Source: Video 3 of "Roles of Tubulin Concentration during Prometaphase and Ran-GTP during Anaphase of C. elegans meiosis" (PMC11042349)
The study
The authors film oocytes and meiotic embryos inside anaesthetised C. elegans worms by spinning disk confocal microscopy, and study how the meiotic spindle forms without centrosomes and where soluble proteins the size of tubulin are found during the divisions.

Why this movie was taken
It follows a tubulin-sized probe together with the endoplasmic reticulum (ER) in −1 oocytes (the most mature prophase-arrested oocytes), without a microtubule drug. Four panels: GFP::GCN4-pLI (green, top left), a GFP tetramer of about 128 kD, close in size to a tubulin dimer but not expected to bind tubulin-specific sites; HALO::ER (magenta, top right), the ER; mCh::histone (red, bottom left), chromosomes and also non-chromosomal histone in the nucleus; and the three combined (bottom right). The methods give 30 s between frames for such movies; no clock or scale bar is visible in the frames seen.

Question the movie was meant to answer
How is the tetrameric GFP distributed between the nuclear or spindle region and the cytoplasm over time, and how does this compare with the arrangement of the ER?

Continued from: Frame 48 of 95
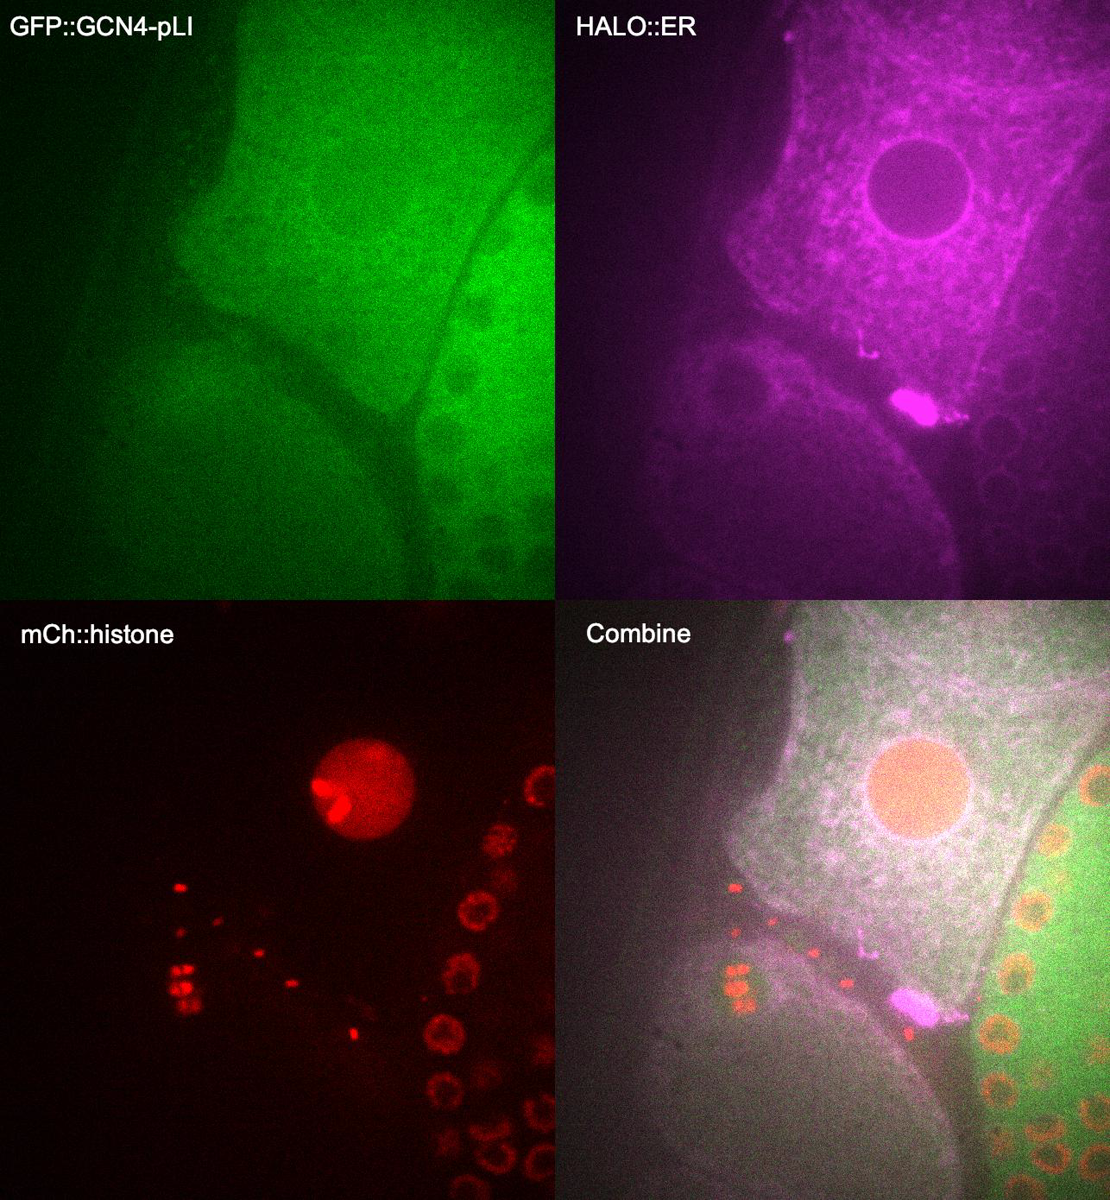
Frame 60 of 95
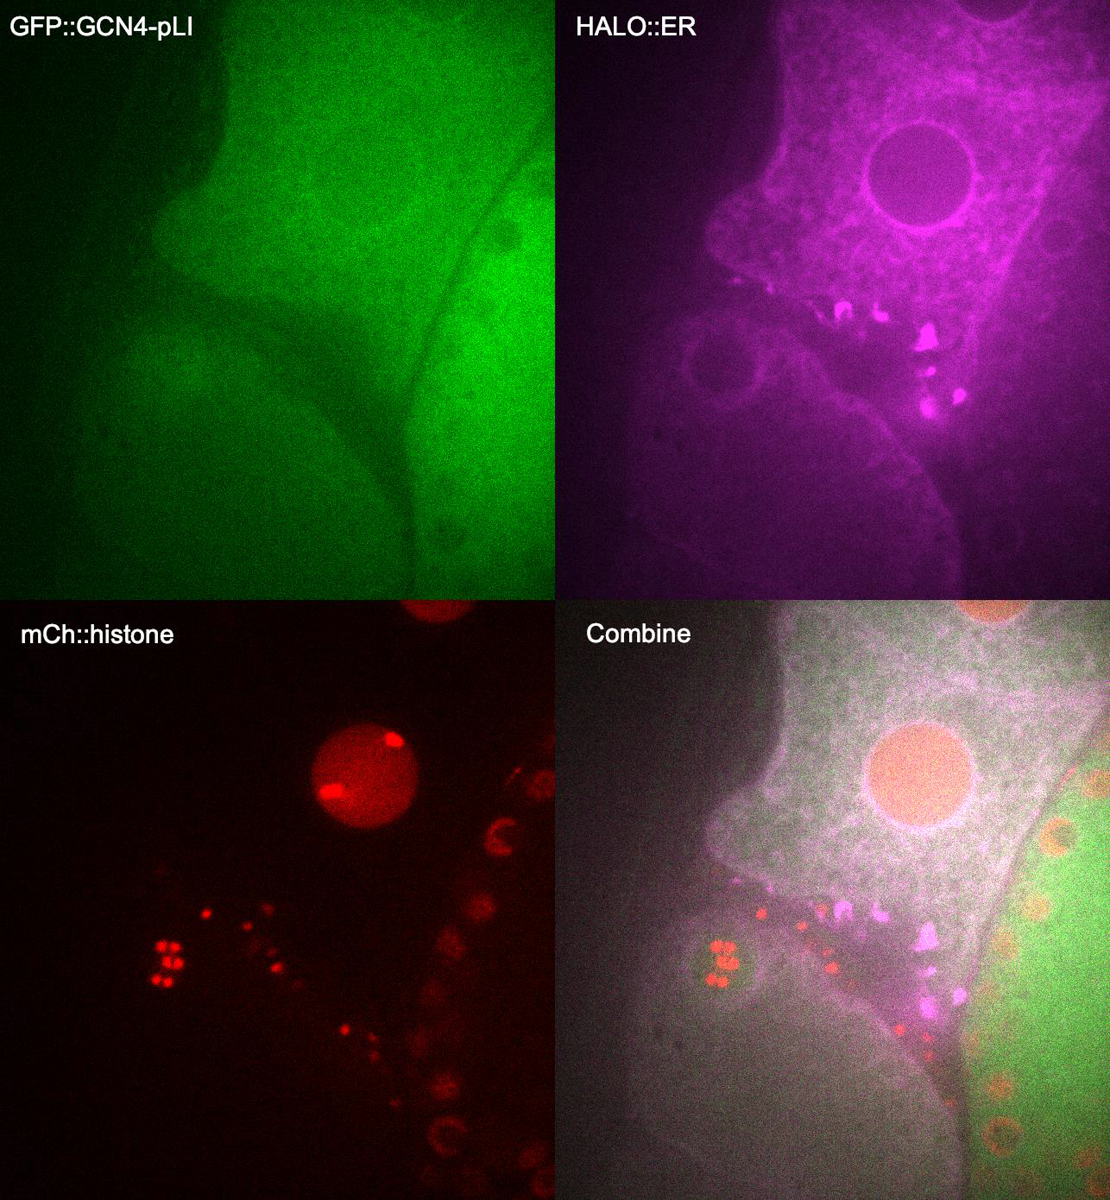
The −1 oocyte now appears to hold its bivalents in a steady metaphase I-like array, probably while its spindle waits for the trigger to separate homologues. Over about six minutes the three pairs of lobes tilt and shift slightly, but the gap within each pair does not steadily widen, so anaphase is not shown. Spindle microtubules remain unlabelled.

Around the chromosomes, the ER marker forms a rounder, clearer rim while staying largely absent inside, and the tetramer remains modestly brighter there. Enrichment therefore persists well after free histone has dispersed, supporting organelle exclusion rather than an intact nuclear barrier. The younger oocyte keeps its closed envelope and free histone without clear tetramer enrichment.

Between the oocytes, a tetramer-poor space widens, and the single ER-rich mass gives way to separate clumps, perhaps somatic tissue rearranging. The younger oocyte's corner rounds into a lobe. However, the distal germline nuclei blur and another oocyte nucleus appears, so depth contributes. Small histone spots, probably sperm, keep shifting along the seam.

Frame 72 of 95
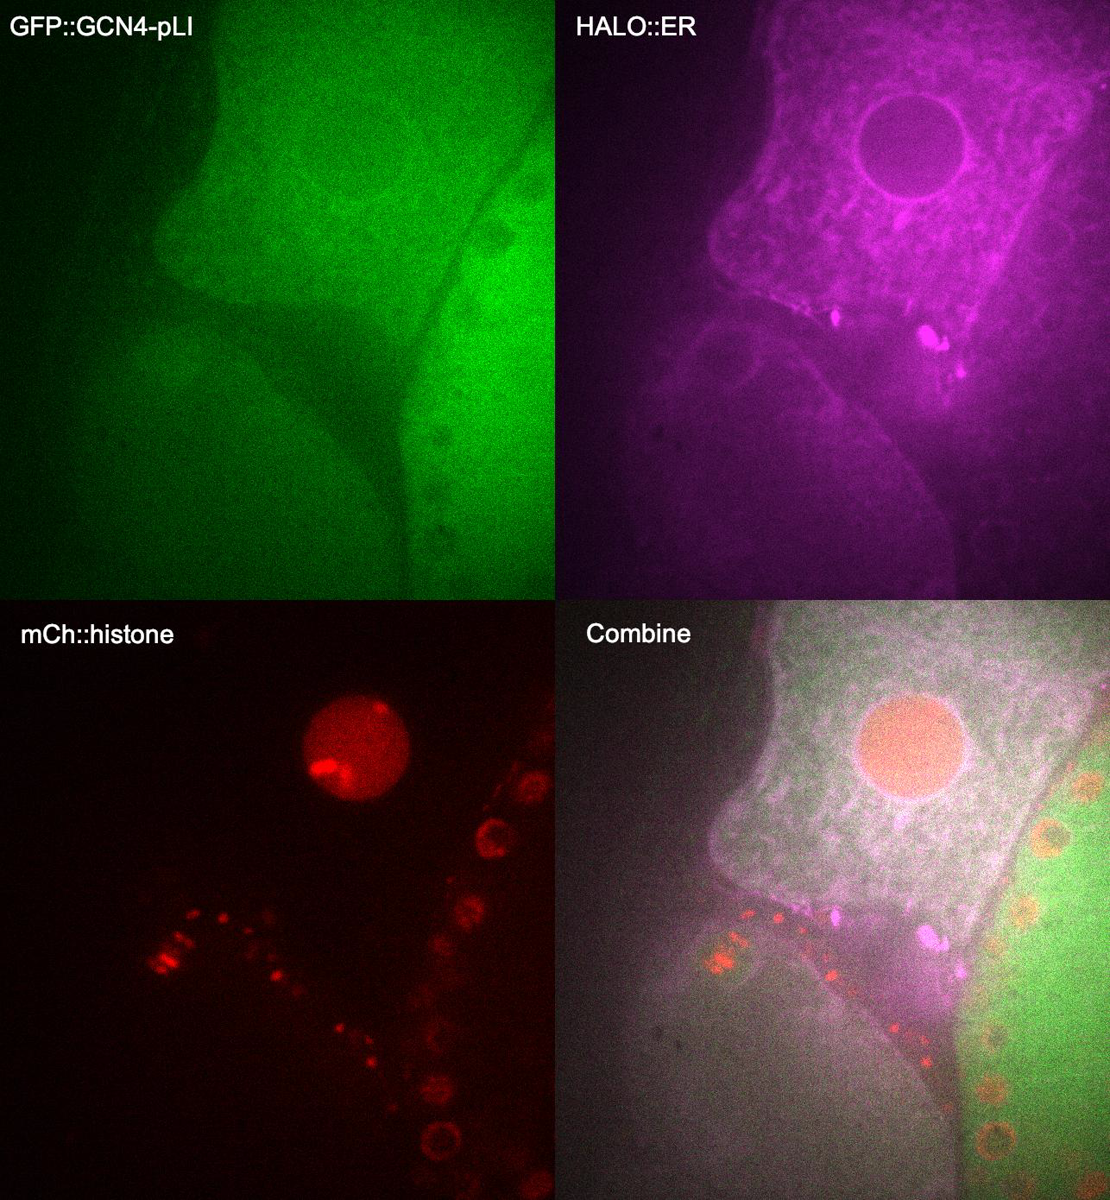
The −1 oocyte is probably turning its spindle while still in a metaphase I-like state. Over about six minutes its three stacked bivalents tilt progressively in one direction, and the array comes to lie more nearly parallel to the oocyte's nearest outer margin. In C. elegans, the meiotic spindle is known to rotate and shorten around anaphase onset, so this could be the start of that step. However, the spindle is unlabelled and cell rotation could do the same. Late on, the lobes shrink and blur, those nearest the seam most, consistent with tilting out of plane; no sustained homologue separation is visible.

The ER-marked rim becomes fainter and less complete, yet a modest, diffuse tetramer excess remains around the chromosomes, so enrichment tolerates a poorly resolved boundary.

The younger oocyte keeps a closed envelope and its free histone, but its cytoplasmic ER becomes coarser and more strand-like, possibly early maturation. Distal germline nuclei sharpen too, so depth contributes. In the gap, the ER-rich clumps become fewer.

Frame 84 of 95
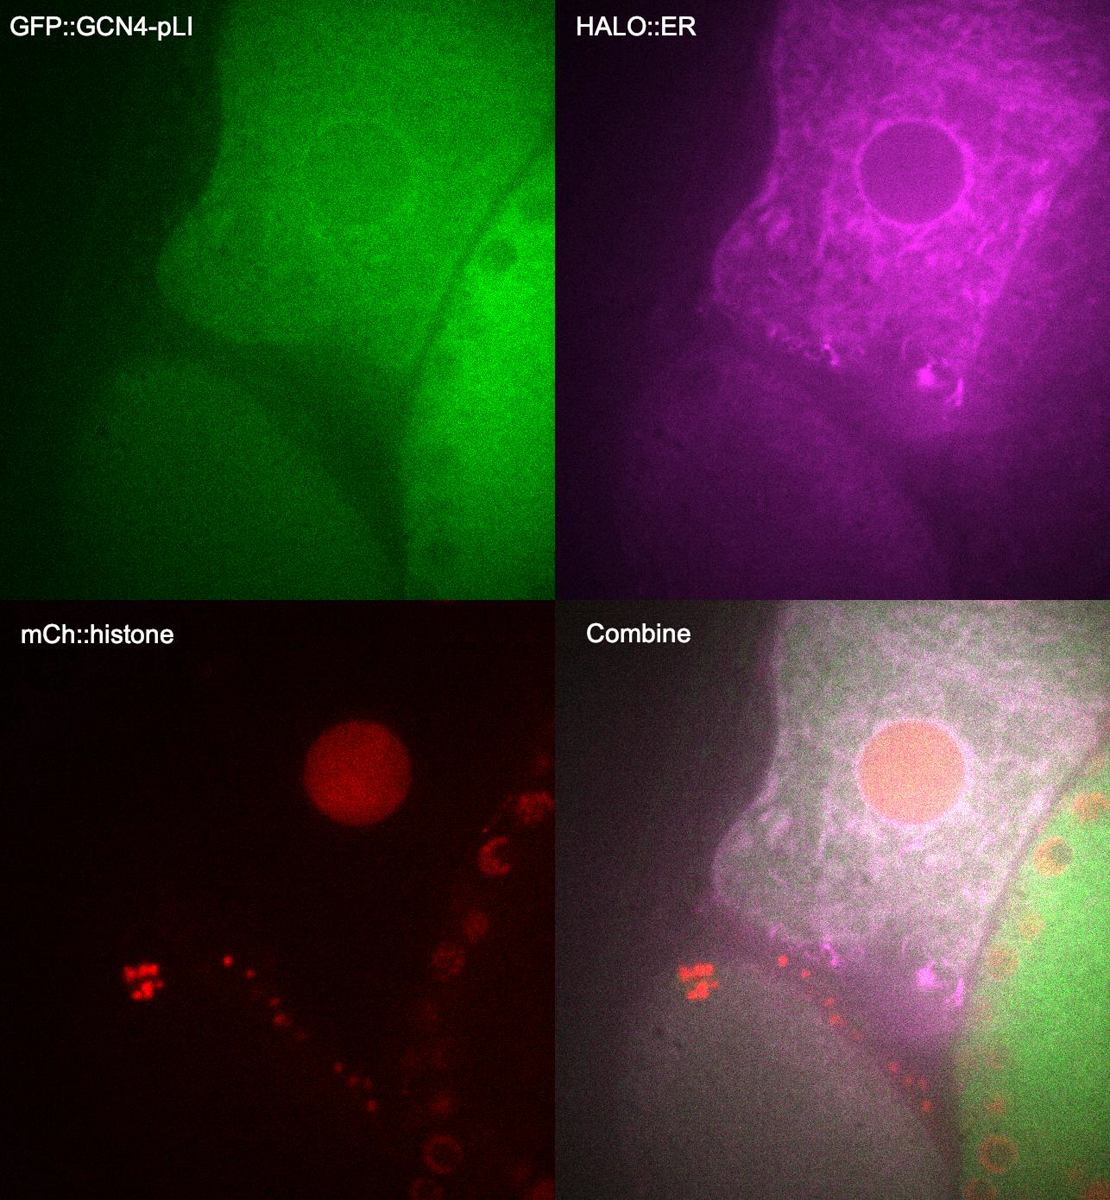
The −1 oocyte loses its tetramer-rich compartment as it probably approaches the end of metaphase I. For the first three minutes the tetramer remains about 15% brighter around the chromosomes than in the deeper ooplasm. The excess then falls away over about two minutes and is gone by the end. The chromosomes stay sharp throughout that fall, so focus loss does not explain it. The ER-marked rim is already weak, and the ER-poor zone dwindles to a faint darker patch by the last frame. In C. elegans, ER, mitochondria and yolk are known to be kept out of the spindle volume through metaphase I [PMC12495482], so the tetramer probably evens out as that exclusion ends; only ER is labelled here.

Within about two minutes the chromosomes return as a compact, tilted grid of rounded lobes, so their earlier shrinkage was mainly tilt or depth. The grid turns further in the same direction, then appears at the very end as two uneven groups with a narrow gap. That could be early anaphase I, but changed tilt could produce the same pattern.

The younger oocyte keeps its closed envelope and free histone without tetramer enrichment. Its ER becomes coarser and brighter-stranded, possibly early maturation, though depth contributes. Its nucleus moves toward the −1 oocyte, but the −1 chromosomes move similarly, suggesting shared tissue drift.

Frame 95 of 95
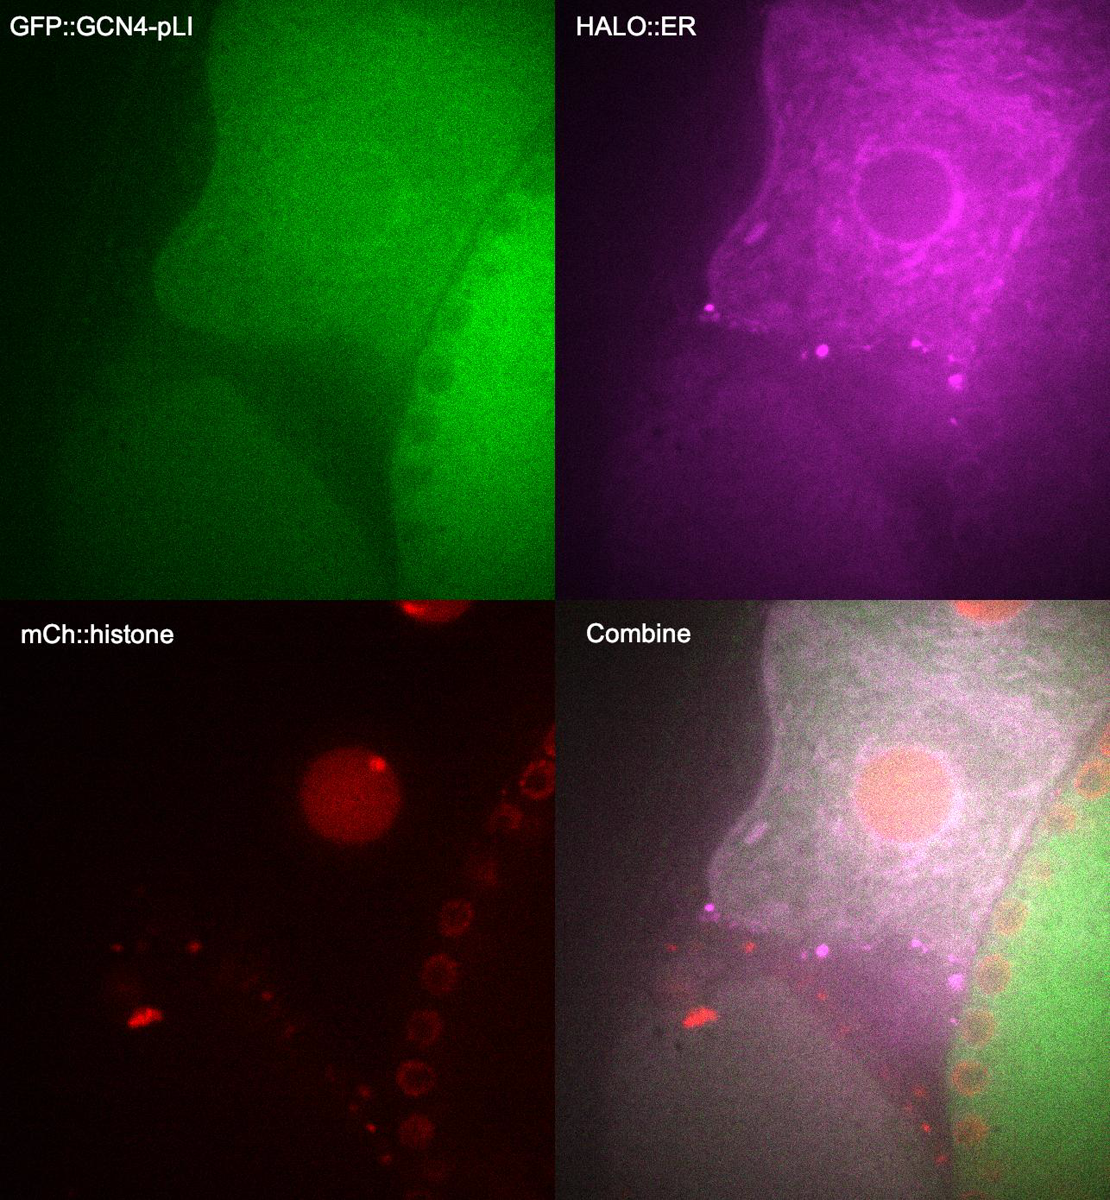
The −1 oocyte is most likely separating its homologues in anaphase I. Within about a minute its two uneven chromosome groups become parallel bars. The distance between them then grows by about half over the next one to two minutes, as the inner set moves deeper into the oocyte. The outer set, beside the margin facing the younger oocyte, fades to a haze, probably by leaving the plane. Directional separation strengthens the earlier anaphase reading, although spindle microtubules are unlabelled and polar body extrusion is not shown.

The spindle region is no longer a separate compartment. The last faint ER-poor patch disappears as the bars form, and the tetramer stays level with the deeper ooplasm beside the inner set, which remains sharp. Tetramer enrichment thus grew as free histone escaped, outlasted the smooth envelope, and vanished just before clear separation, roughly together with the ER boundary. This best fits exclusion of organelles by surrounding ER, although binding lost at anaphase would follow the same timing.

The younger oocyte still has a closed envelope, free histone and no tetramer enrichment. Its ER is finer again, weakening the earlier suggestion of maturation, though another oocyte nucleus entering view shows that the section also shifts.

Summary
*Times assume 30 s per frame.* A prophase-arrested oocyte keeps its chromosomes behind a nuclear envelope; maturation removes that barrier so that a spindle can form without centrosomes. The −1 oocyte stays arrested for about 10 min, its ER-marked envelope closed and its free histone inside. Free histone then escapes over about 10–13.5 min, while that envelope still looks continuous, and the tetramer rises in the nucleus over the same minutes. By 16 min the tetramer is clearly enriched in the ER-poor former nucleus and the bivalents have clustered. The envelope becomes scalloped and interrupted at about 17 min as the oocyte rounds up. It is moved and reshaped over 17–24 min, probably by ovulation into the spermatheca, whose wall is unlabelled. From about 18 min side-on bivalents appear as roughly parallel pairs of lobes, and by 23.5 min they form a stacked array within a patchy ER rim. This metaphase I-like array tilts progressively from about 30 min. The tetramer excess disappears at about 39–41 min, and from about 42 min two chromosome groups move apart, most likely anaphase I. The younger oocyte remains arrested.

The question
The movie answers this well for one oocyte. Before maturation (frames 1–19) the tetramer is even or a few percent dimmer just inside the nucleus. As free histone escapes it draws level (about frame 21), is 5–10% brighter by frame 25, and about 10–20% brighter by frames 33–34, while the ER still outlines the space. The pattern returns whenever the chromosomes are in plane (frames 37–41, 44–78), so a smooth envelope is not required. The excess then falls to nothing over frames 79–83, with chromosomes still sharp, and the last ER-poor patch is gone by about frame 87. The tetramer thus complements the ER from envelope leakage to anaphase I, fitting organelle exclusion that leaves more volume for soluble protein. ER, mitochondria and yolk are known to be excluded from this spindle through metaphase I [PMC12495482]; here only ER is labelled, and weak binding is not excluded. Focus shifts obscure frames 36 and 43.

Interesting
1. The envelope exchanges histone and tetramer minutes before its ER-marked outline breaks up, and enrichment starts during the leak. Pore complexes may disassemble before membranes open. The order is fairly certain, the mechanism is not. Film a tagged nucleoporin and lamin with inert probes of several sizes at faster intervals.

2. The tetramer evens out one to three minutes before the chromosome sets are clearly apart, while the array turns by roughly 60° between about 30 and 42 min. Loss of ER exclusion may be triggered with anaphase rather than caused by chromosome movement; the tilt could be spindle rotation or cell movement. Separation comes about 29 min after histone levels off, at the slow end of the 15–29 min reported for control oocytes filmed in utero [PMC7328010], so anaesthesia may slow it. I am confident of the order and unsure of the causes. Label tubulin and the plasma membrane, collect z-stacks and vary the anaesthetic.

3. ER-marker-rich material bunches between the oocytes during ovulation (frames 35–48), then becomes sparse clumps. It could be contracted sheath or spermathecal tissue, or membrane shed by an oocyte. The material is clear, its identity is a guess. Compare germline-only and somatic-only ER markers with a labelled sheath.

